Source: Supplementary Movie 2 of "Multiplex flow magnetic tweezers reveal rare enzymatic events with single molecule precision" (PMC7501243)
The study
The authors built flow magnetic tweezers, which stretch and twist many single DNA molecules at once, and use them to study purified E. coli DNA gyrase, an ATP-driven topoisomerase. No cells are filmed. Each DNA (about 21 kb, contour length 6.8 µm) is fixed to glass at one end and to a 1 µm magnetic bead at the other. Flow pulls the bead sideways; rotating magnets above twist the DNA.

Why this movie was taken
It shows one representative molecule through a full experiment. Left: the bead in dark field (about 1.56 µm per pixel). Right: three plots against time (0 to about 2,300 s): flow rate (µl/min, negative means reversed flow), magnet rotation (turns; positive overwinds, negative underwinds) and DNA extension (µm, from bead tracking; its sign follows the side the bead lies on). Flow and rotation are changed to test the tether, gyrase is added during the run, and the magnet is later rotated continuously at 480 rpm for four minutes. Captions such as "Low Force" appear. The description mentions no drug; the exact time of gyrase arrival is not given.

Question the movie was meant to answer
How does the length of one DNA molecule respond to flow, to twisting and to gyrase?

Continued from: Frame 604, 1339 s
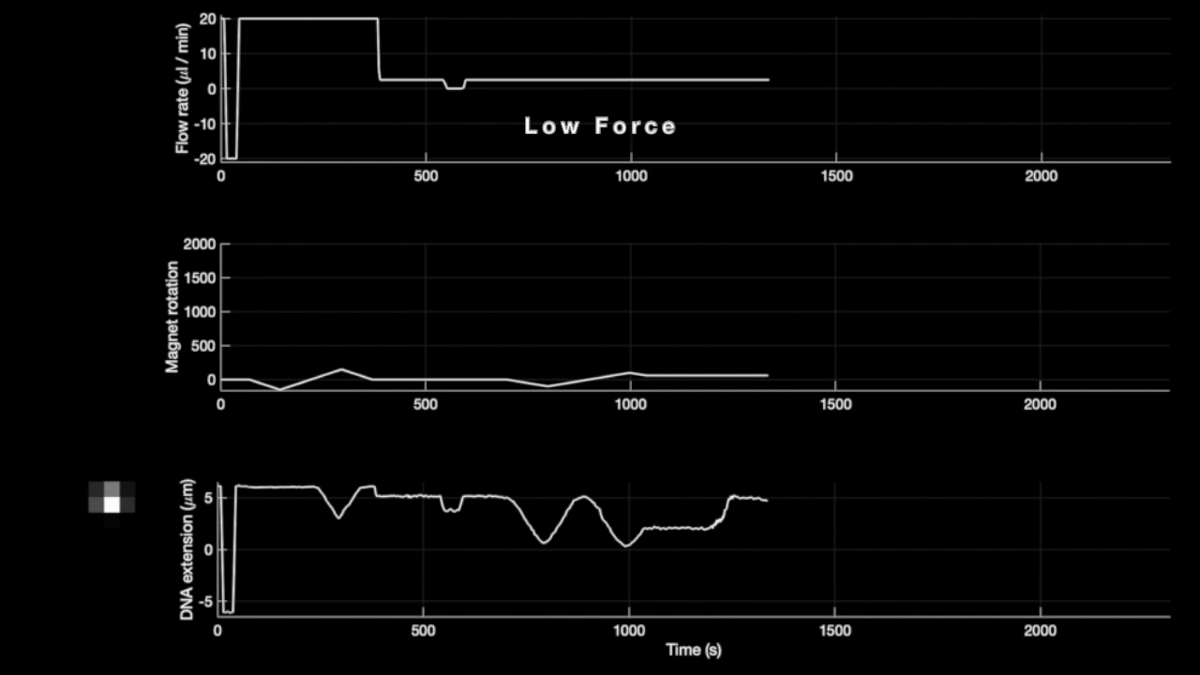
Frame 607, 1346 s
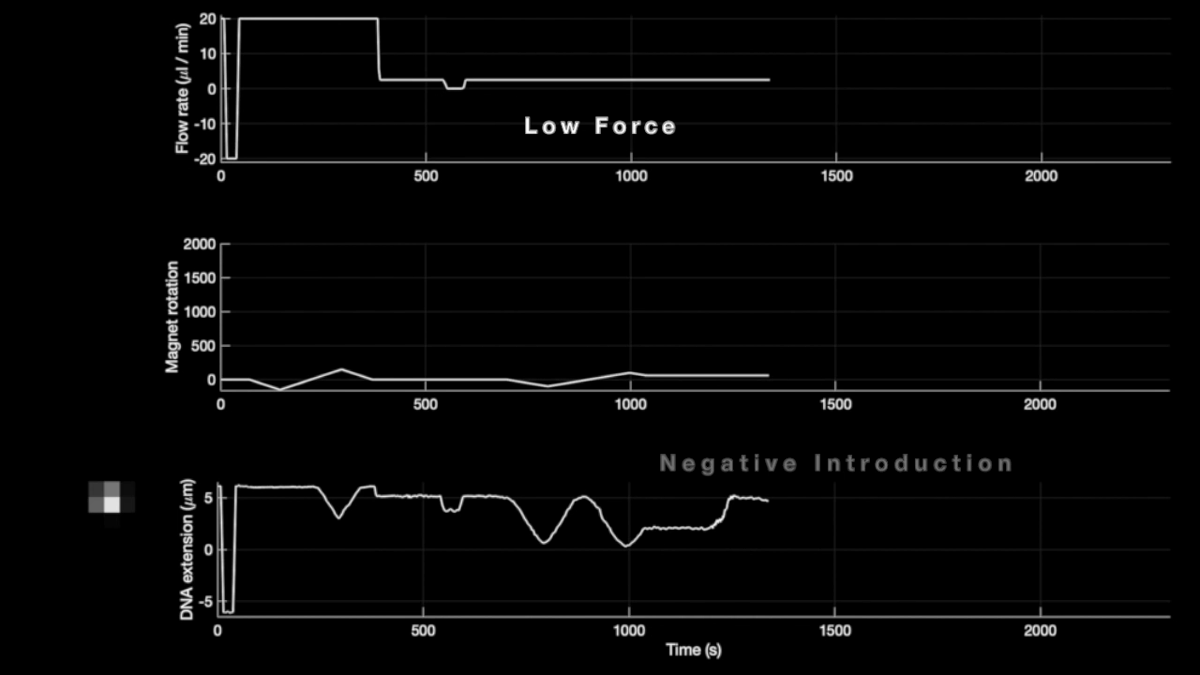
The DNA has not measurably changed over this interval: its length stays near 4.75 µm, the plot clock barely advances past 1,335 s, and flow and the +60-turn magnet setting are constant. The slight shift in the bead's light is no larger than normal flicker. The fading-in "Negative Introduction" caption shows that the authors read the sag as gyrase adding negative supercoils, which agrees with the earlier interpretation but is not independent evidence.

If they are right, the molecule is probably just leaving the rounded top of its twist–length curve, where each link removed costs little length. Once negative plectonemes are established, the same 0.2 links per second should shorten it by roughly 10 nm per second, so a steeper fall would not by itself mean faster enzymes. In other single-molecule work, tension of this order already hinders gyrase's wrapping, which could contribute to the slow pace here.

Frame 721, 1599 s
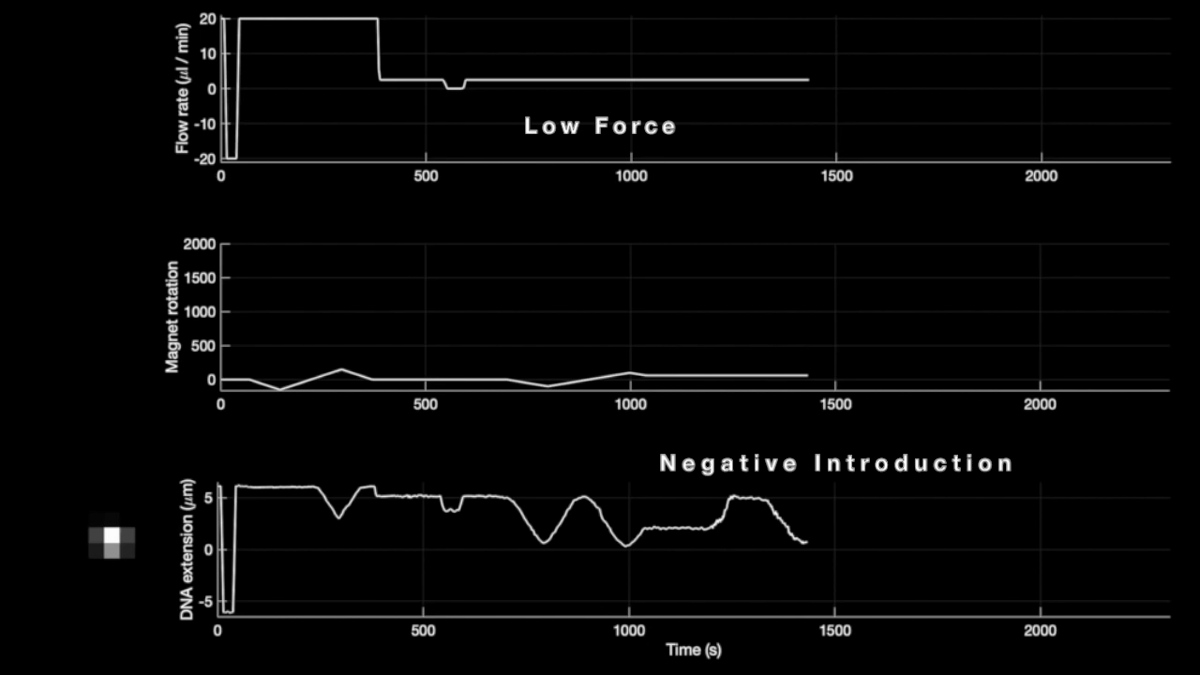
Gyrase is now clearly driving the DNA into negative supercoils, which requires ATP. With flow and the +60-turn magnet setting unchanged, the molecule shortens from about 4.75 to 0.75 µm by roughly 1,430 s on the plot clock, and the bead moves toward its anchor. A nick would have left it long, and wrapping alone would need about 100 bound enzymes.

In the earlier winding test this length corresponded to about −95 turns, so gyrase has probably removed some 155 links since it began, or nearly 80 strand-passage cycles. The fall of about 55 nm per second, at 60 nm per turn, means about 0.9 links per second, half the relaxation rate and within reach of a single E. coli enzyme (PMC7038939). The earlier 0.2 links per second, and the slow shortening predicted from it, therefore underestimated the established pace; the initial lag may reflect slow early cycles or later-arriving enzymes.

Shortening levels off over the last 10–15 s. Gyrase may be stalling against torque, or the bead may have neared its anchor, where further supercoiling would be hidden.

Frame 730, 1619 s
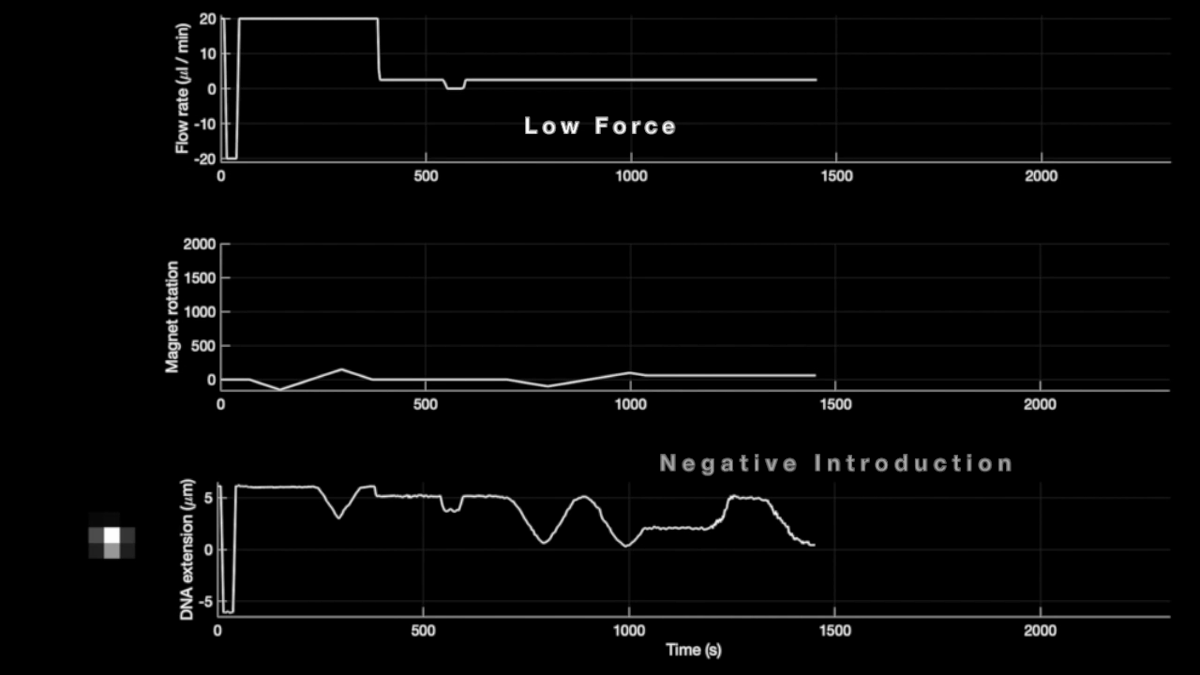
The DNA is probably close to fully coiled, with little extended helix left to report further gyrase work. With flow and the +60-turn magnet setting unchanged, it shortens only from about 0.75 to 0.5 µm by roughly 1,450 s on the plot clock, less than a third of the earlier rate, while the bead barely moves.

This further loss shows that the levelling in the last note was not a complete stop. Overwinding earlier pulled this tether to about 0.3 µm, so 0.75 µm was probably not a hard floor either.

A torque stall alone fits less well: at constant tension, torque should stay nearly steady while extended DNA converts to plectonemes, and climb only once that DNA runs out. The present state, near −100 turns or −5%, is also below the roughly −9 to −12% that E. coli gyrase reaches on plasmids (PMC7038939). Gyrase may therefore still be cycling unseen; length cannot tell. Adding positive turns could.

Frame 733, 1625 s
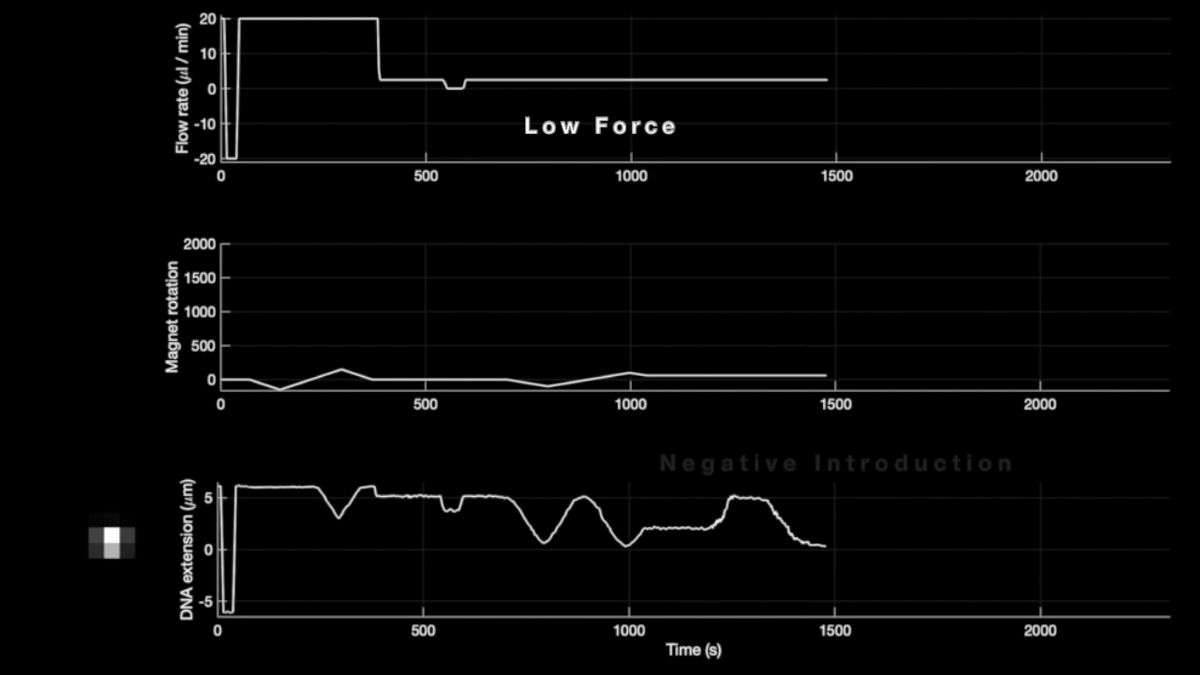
The DNA has essentially bottomed out in its compact, negatively supercoiled state, so gyrase's progress is no longer readable from length. With flow and the +60-turn magnet setting unchanged, it shortens only from about 0.5 to 0.35 µm by roughly 1,478 s on the plot clock, and the bead stays put. This is about the shortest length reached when the magnets overwound the same molecule, so the limit is probably set by exhaustion of extended helix and the bead's closeness to its anchor.

At 60 nm per turn, the loss would mean less than 0.1 link per second, but that conversion no longer holds this close to the floor. Gyrase may be idling, stalled or still cycling.

Raising the force would not count hidden links, because this underwound DNA stayed near 6 µm at high force even at −150 turns. Added positive turns would be a better test.

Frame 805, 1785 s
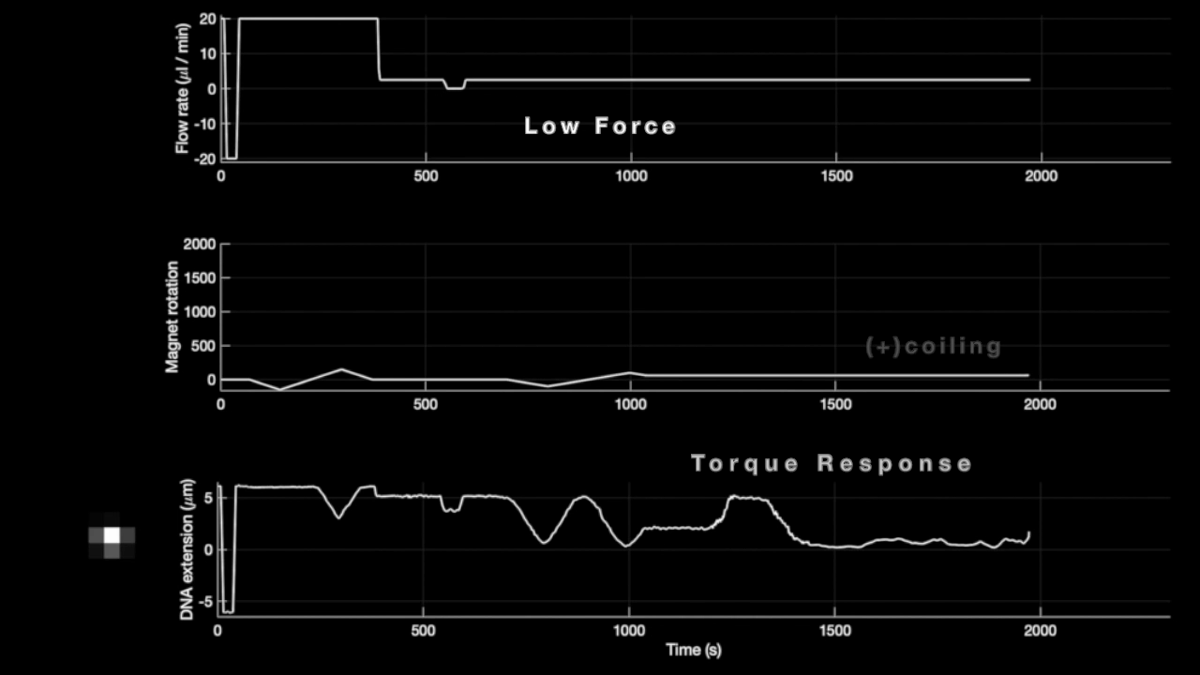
The DNA stays mostly coiled for almost 500 s on the plot clock, probably because gyrase's net supercoiling has largely stopped. It sits near 0.3 µm until about 1,565 s, then wanders between roughly 0.3 and 1 µm with flow at 2.5 µl/min and the magnets at +60 turns, so the floor described in the last note was not permanent.

At 60 nm per turn, these swings would equal about 10–12 links. Gyrase may be losing some negative supercoils, by slippage or ATP-independent relaxation, and restoring them; local strand separation could also lengthen the helix. The bead itself shifts by a similar 0.6 µm in the same sequence as the trace, so the swings are probably real bead motion, not tracking noise. Brief sticking near the surface or stage drift remains possible.

At about 1,970 s the DNA lengthens abruptly to about 1.7 µm as "(+)coiling" and "Torque Response" appear. Some 15 positive turns could cancel enough negative supercoils to do this. At 480 rpm that takes about 2 s and would barely register on the rotation plot, so the magnets may have just started.

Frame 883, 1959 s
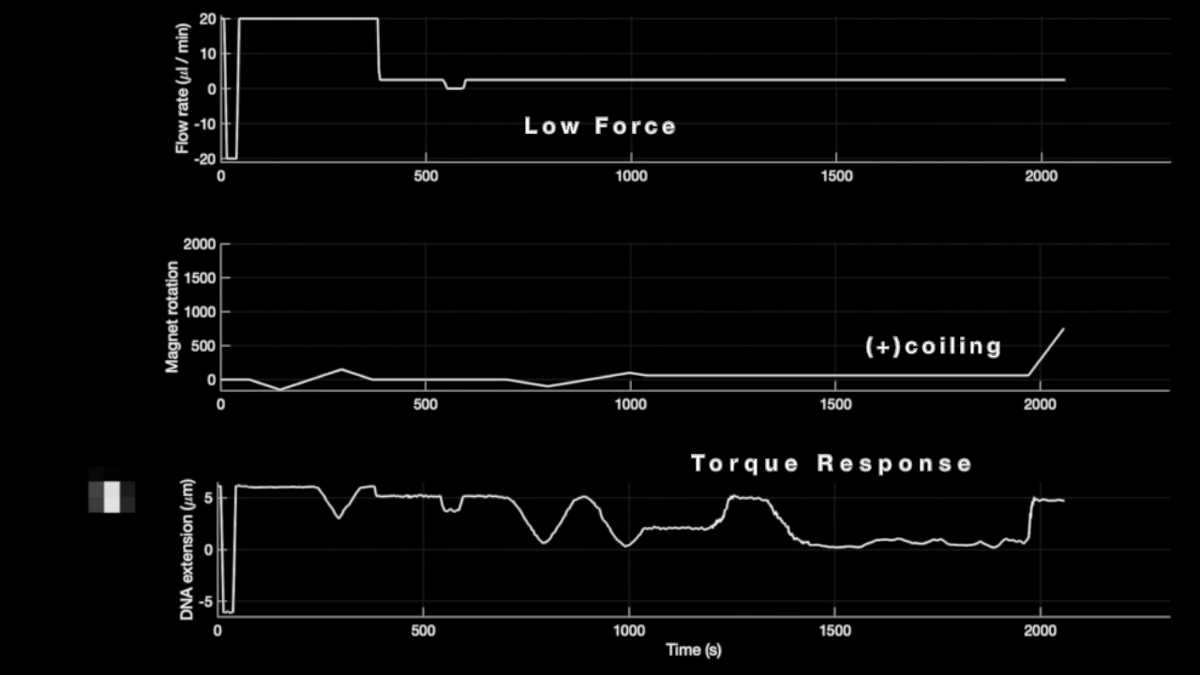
Gyrase is probably keeping pace with the magnets, removing positive turns as fast as they arrive. Rotation climbs from +60 to about +750 turns by roughly 2,057 s on the plot clock, which fits 480 rpm and confirms that the magnets had just started. The DNA first lengthens to about 4.9 µm within some 10–15 s, as roughly 100 added turns cancel its negative supercoils. That promptness argues against the large hidden reserve of negative links that earlier notes left open.

The molecule then stays near 4.8–4.9 µm for about 70 s. Unopposed, it should have coiled to the floor in under 15 s. Holding length against 8 turns per second requires about four strand-passage cycles per second, four times the earlier relaxation rate, probably shared by several gyrases. The slight deficit from 5.1 µm may reflect residual positive supercoils or wrapped enzymes.

A new nick, or a bead no longer following the magnets, could also keep the DNA long; shortening after rotation stops would favour gyrase.

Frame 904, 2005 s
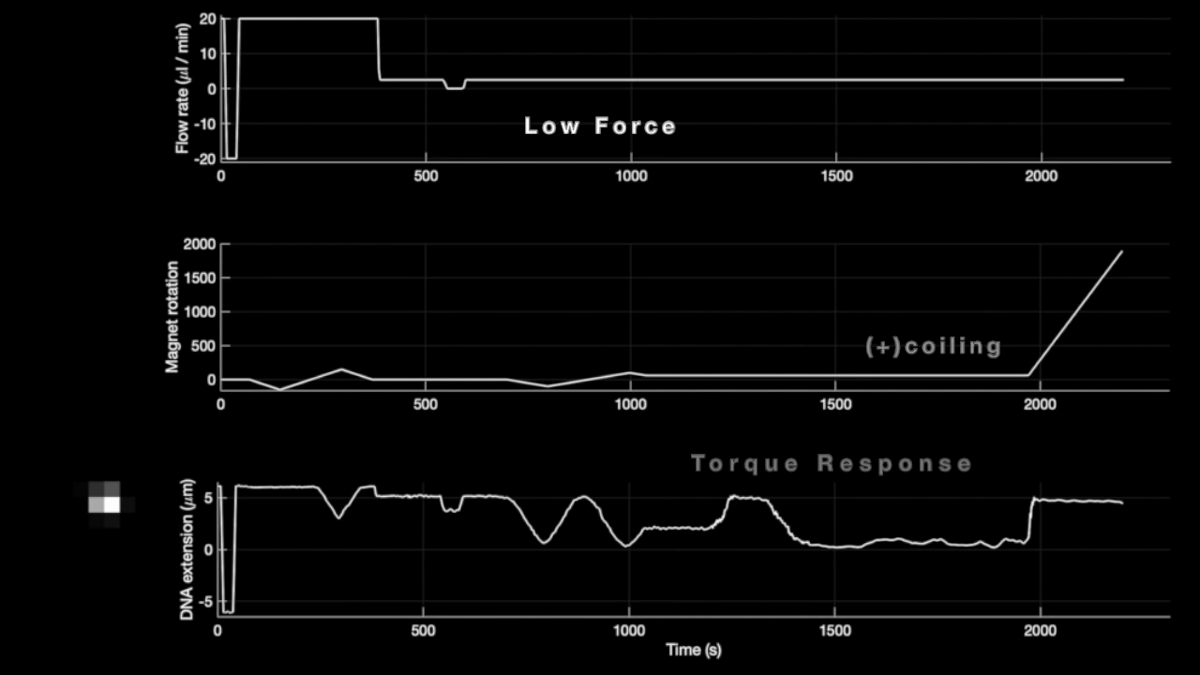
Gyrase is probably still removing positive turns as fast as the magnets add them, now for almost the whole four-minute challenge. Rotation climbs from about +750 to +1,900 turns by roughly 2,200 s on the plot clock, yet the DNA holds about 4.7–4.8 µm until about 2,175 s at unchanged flow and only then dips to about 4.55 µm. Allowing for the turns that first cancelled its negative supercoils, gyrase would have removed over 1,700 links, or more than 850 strand-passage cycles, without visible exhaustion.

The balance is probably self-correcting: any surplus positive plectonemes supply more crossings for gyrase to pass, so its output rises to match the winding. The late dip could be a brief backlog of perhaps 5–20 turns, around 1% of those added, as when one enzyme pauses, or a few more wrapped enzymes; at about a tenth of a camera pixel, drift is also possible.

A nick or a decoupled bead remains unexcluded: both predict a steady length, but so small a dip cannot rule them out. The decisive test, shortening once rotation stops, has not yet come.

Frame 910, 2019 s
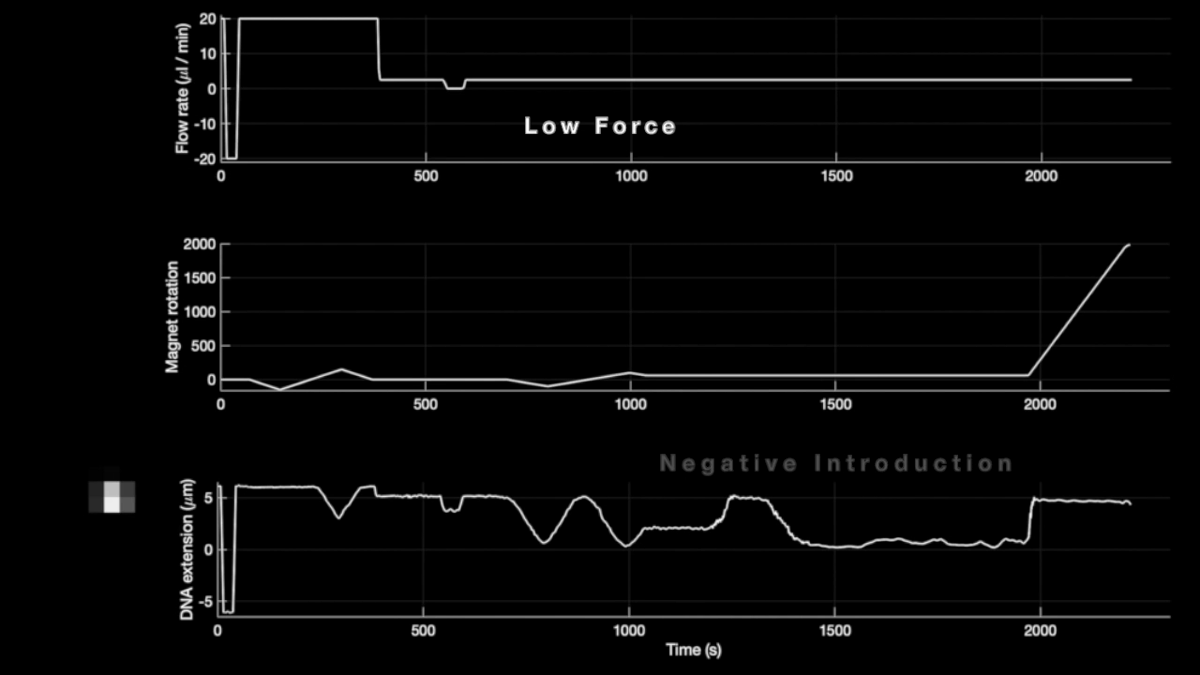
Gyrase has met the full challenge, and the magnets have just stopped: rotation levels off near +1,980 turns at about 2,210 s on the plot clock, the 1,920 turns expected from four minutes at 480 rpm. The DNA is still around 4.5 µm at unchanged flow, so if gyrase did this, it removed some 1,800 links, or about 900 strand-passage cycles.

Around the stop, the molecule lengthens slightly from about 4.55 to 4.75 µm, then falls to roughly 4.5 µm. Gyrase may be clearing a small positive backlog and then starting to add negative supercoils, but the changes are under a fifth of a camera pixel, and the rise seems to begin just before rotation ends.

The fading-in "Negative Introduction" caption gives the authors' reading. Only a few seconds of parked magnets are recorded, so a nick or decoupled bead is not yet excluded; continued shortening to well below 4 µm would exclude both.

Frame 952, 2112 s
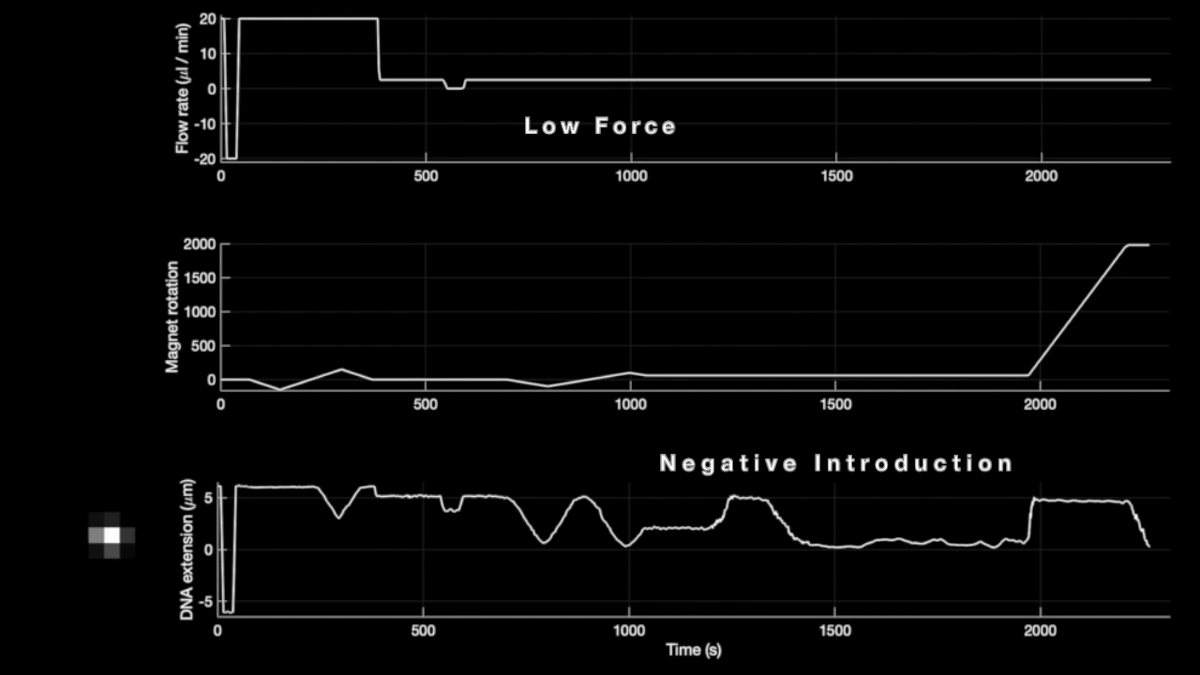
Gyrase is rapidly driving the DNA into negative supercoils now that the magnets have stopped opposing it. With rotation parked near +1,980 turns and flow unchanged, the molecule shortens from about 4.5 to 0.4 µm by roughly 2,263 s on the plot clock, and the bead moves two to three pixels toward its anchor.

This is the awaited test: a nicked helix could not hold these coils, and a bead that had stopped following the magnets would have let gyrase coil the DNA during the challenge. The balance was therefore real, with some 1,800 positive turns removed.

The fall, near 95 nm per second apart from a brief slowing around 3.1 µm, means about 1.6 links per second at 60 nm per turn, or 0.8 strand-passage cycles per second. That is a fifth of the challenge rate, as expected without ready-made positive crossings, but nearly twice the first introduction rate, and it lacks that 80 s sag. More enzymes may be loaded now, which would favour late arrival as the cause of the first lag. Yet one E. coli gyrase can add 1–2 supercoils per second (PMC7038939), so a single enzyme pausing less would also fit.

